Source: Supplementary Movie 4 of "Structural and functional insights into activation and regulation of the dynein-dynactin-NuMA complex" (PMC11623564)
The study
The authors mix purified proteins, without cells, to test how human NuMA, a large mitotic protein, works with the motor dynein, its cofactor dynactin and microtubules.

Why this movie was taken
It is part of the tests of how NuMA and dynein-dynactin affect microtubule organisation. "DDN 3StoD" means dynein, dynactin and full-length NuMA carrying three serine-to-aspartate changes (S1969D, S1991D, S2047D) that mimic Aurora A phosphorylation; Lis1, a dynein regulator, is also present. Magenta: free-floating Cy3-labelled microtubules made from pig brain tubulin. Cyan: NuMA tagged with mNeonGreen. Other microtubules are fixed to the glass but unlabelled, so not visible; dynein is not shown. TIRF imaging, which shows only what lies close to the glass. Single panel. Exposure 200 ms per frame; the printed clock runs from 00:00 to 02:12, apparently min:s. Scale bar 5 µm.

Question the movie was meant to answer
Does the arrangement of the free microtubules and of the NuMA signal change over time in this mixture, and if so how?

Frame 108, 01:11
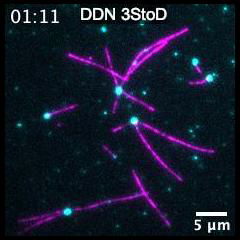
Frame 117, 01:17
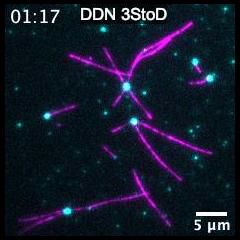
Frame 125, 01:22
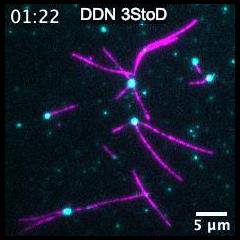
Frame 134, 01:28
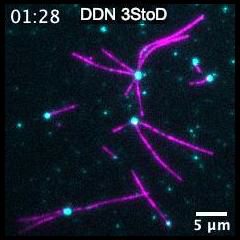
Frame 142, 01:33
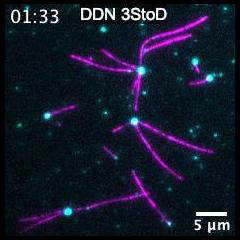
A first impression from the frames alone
A stationary NuMA spot may tow microtubules outward, and this outward motion is what focuses the fan. Seen: from about 01:09 the upper-right arms slide outward by several micrometres along a curved path past a NuMA spot that has not moved since 00:00. The NuMA focus is dragged after them until it meets the inner ends of the left arms, and the roughly 2 µm gap closes by 01:28. Established: dynein held in place pushes a microtubule plus end first. Inference: a glass-stuck motor can build an aster by pulling arms out of the centre until the focus catches up. The usual picture is motors in the focus reeling minus ends in. The background describes no such route.

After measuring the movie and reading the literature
An aster is dragged past a fixed spot
In one event, two arms of a microtubule aster slid outward about 5 micrometres past a fixed NuMA spot and the already attached centre moved with them; what pulled them was not imaged, and there is no good evidence that the slide focused the aster.

Dynein, the glass-bound microtubules and repeats cannot be seen in this movie, so what follows separates one measured event from its untested cause.

In this purified mixture an aster with two long upper-right arms sits still for over a minute. A dim NuMA spot lies at the bend of the longer arm and does not move beyond field drift. From about frame 105 the arms slide outward past it. The tip moves about 4.5 µm, and the arm length beyond the spot grows from 44 to 75 px, or 5 µm. The slide comes in two bursts with a stall between them. That part of the first observation is right, for one of the two asters in the field.

The focus did not catch up with the arms. Its distance to the arm tip, along the arm, stayed close to 97 px through most of the slide. Focus and arms were already joined and travelled together. The dark zone at the centre, read as a gap, is explained in the paper's own legend: microtubules there bend up out of the thin illuminated layer. The event moved an aster; it is not evidence of a new way to build one.

What pulled? A motor held near the bend and walking toward the minus ends would push the arms plus end first and drag the centre. The straightening of the bowed arm, the tip's early lead and the trailing side arms favour a pull from the arm side. At frame 105 NuMA signal at the spot tripled, and a particle then ran inward along the arm at 1.6 µm/s, within the paper's spread. It may have been the switch, but the tip had crept about 1 px beforehand, the second burst had no arrival, and six clear NuMA passes elsewhere caused no sliding. Late in the slide the focus outran the tip and the long arm bowed off the spot. I put the held motor at about even odds; a hidden track is the main rival.

One free microtubule in this movie does something similar at the focus: between frames 48 and 88 it passes bare end first through the focus until its NuMA end arrives. If that end is minus, pushing microtubules outward from a fixed cluster is the ordinary focusing step, so the contrast with 'reeling in' weakens.

The paper reports minus-end transport and aster formation; the passages read do not describe this event. Plus-end-led sliding by the same proteins and spindle pulling by NuMA-dynein clusters are published. No opened movie can test a repeat. One event, probably ordinary motors, modest interest.

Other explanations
1. Hidden glass-bound microtubule under the path, with motors along it rather than at one point (about 30%). For: such microtubules are in the assay; sliding goes on off the spot; second burst has no event at the spot. Against: NuMA mean and SD maps show no clear track, but that test had no positive control off the labelled microtubules, so it does not exclude one.

2. The focus drives itself and pushes the arms (about 10% for the whole event, more likely for frames 124-147). For: focus outruns the tip, long arm bows. Against: at onset the tip leads and the bow straightens.

3. The spot is a chance neighbour (overlaps 1 and 2). For: about 43 comparable off-microtubule NuMA spots in the field, so very roughly one chance spot per two such arms (inference); 6 of 7 clear NuMA passes had no sliding. Against: main movement starts within one frame of the NuMA jump at the bend, n=1.

4. Drift, flow or elastic release alone (under 5%). Reference spots move about 1 px or less; two bursts with a 4 s stall do not fit one release.

Remainder (about 5%): unknown.

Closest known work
NEAREST: PMC11812572 (opened): purified dynein/dynactin/NuMA/Lis1 transports NuMA-capped microtubules along glass-fixed ones at 3-400 nm/s, including antiparallel sliding led by the plus end (Fig. S5 C-D). Same: proteins, plus-end-led sliding, speed range (0.2-0.4 µm/s here). Left as new: a whole multi-arm aster carried along, seen once.

PMC6037482 (opened): cortical dynein-dynactin-NuMA clusters pull spindles by gliding astral microtubules. Same: held clusters act on arms and move the pole. Differs: in cells.

PMC3762337 (opened): surface-bound dynein glides microtubules; dynein slides antiparallel pairs. No NuMA or aster.

PMC10881172, PMC5706958, PMC12651242: titles and openings only, not opened.

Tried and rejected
Splice and drift checks: clean. Hidden-track search by NuMA mean/SD maps: inconclusive; the text label and image compression hide the region above about y = 22. Red intensity next to the focus as a gap measure: confounded by crossing microtubules, not used. Automatic vertex finder failed on middle frames (it picked the right arms); only the first two rows and the pictures are used. Lasting NuMA gain at the spot as proof that motors stayed: not found (58 for frames 104-120, but 40 for 120-147, against 42-47 before). The long-arm trace is forced through the spot, so lengths at frames 136-147 are less reliable. The short arm's tip was judged by eye, not tracked.

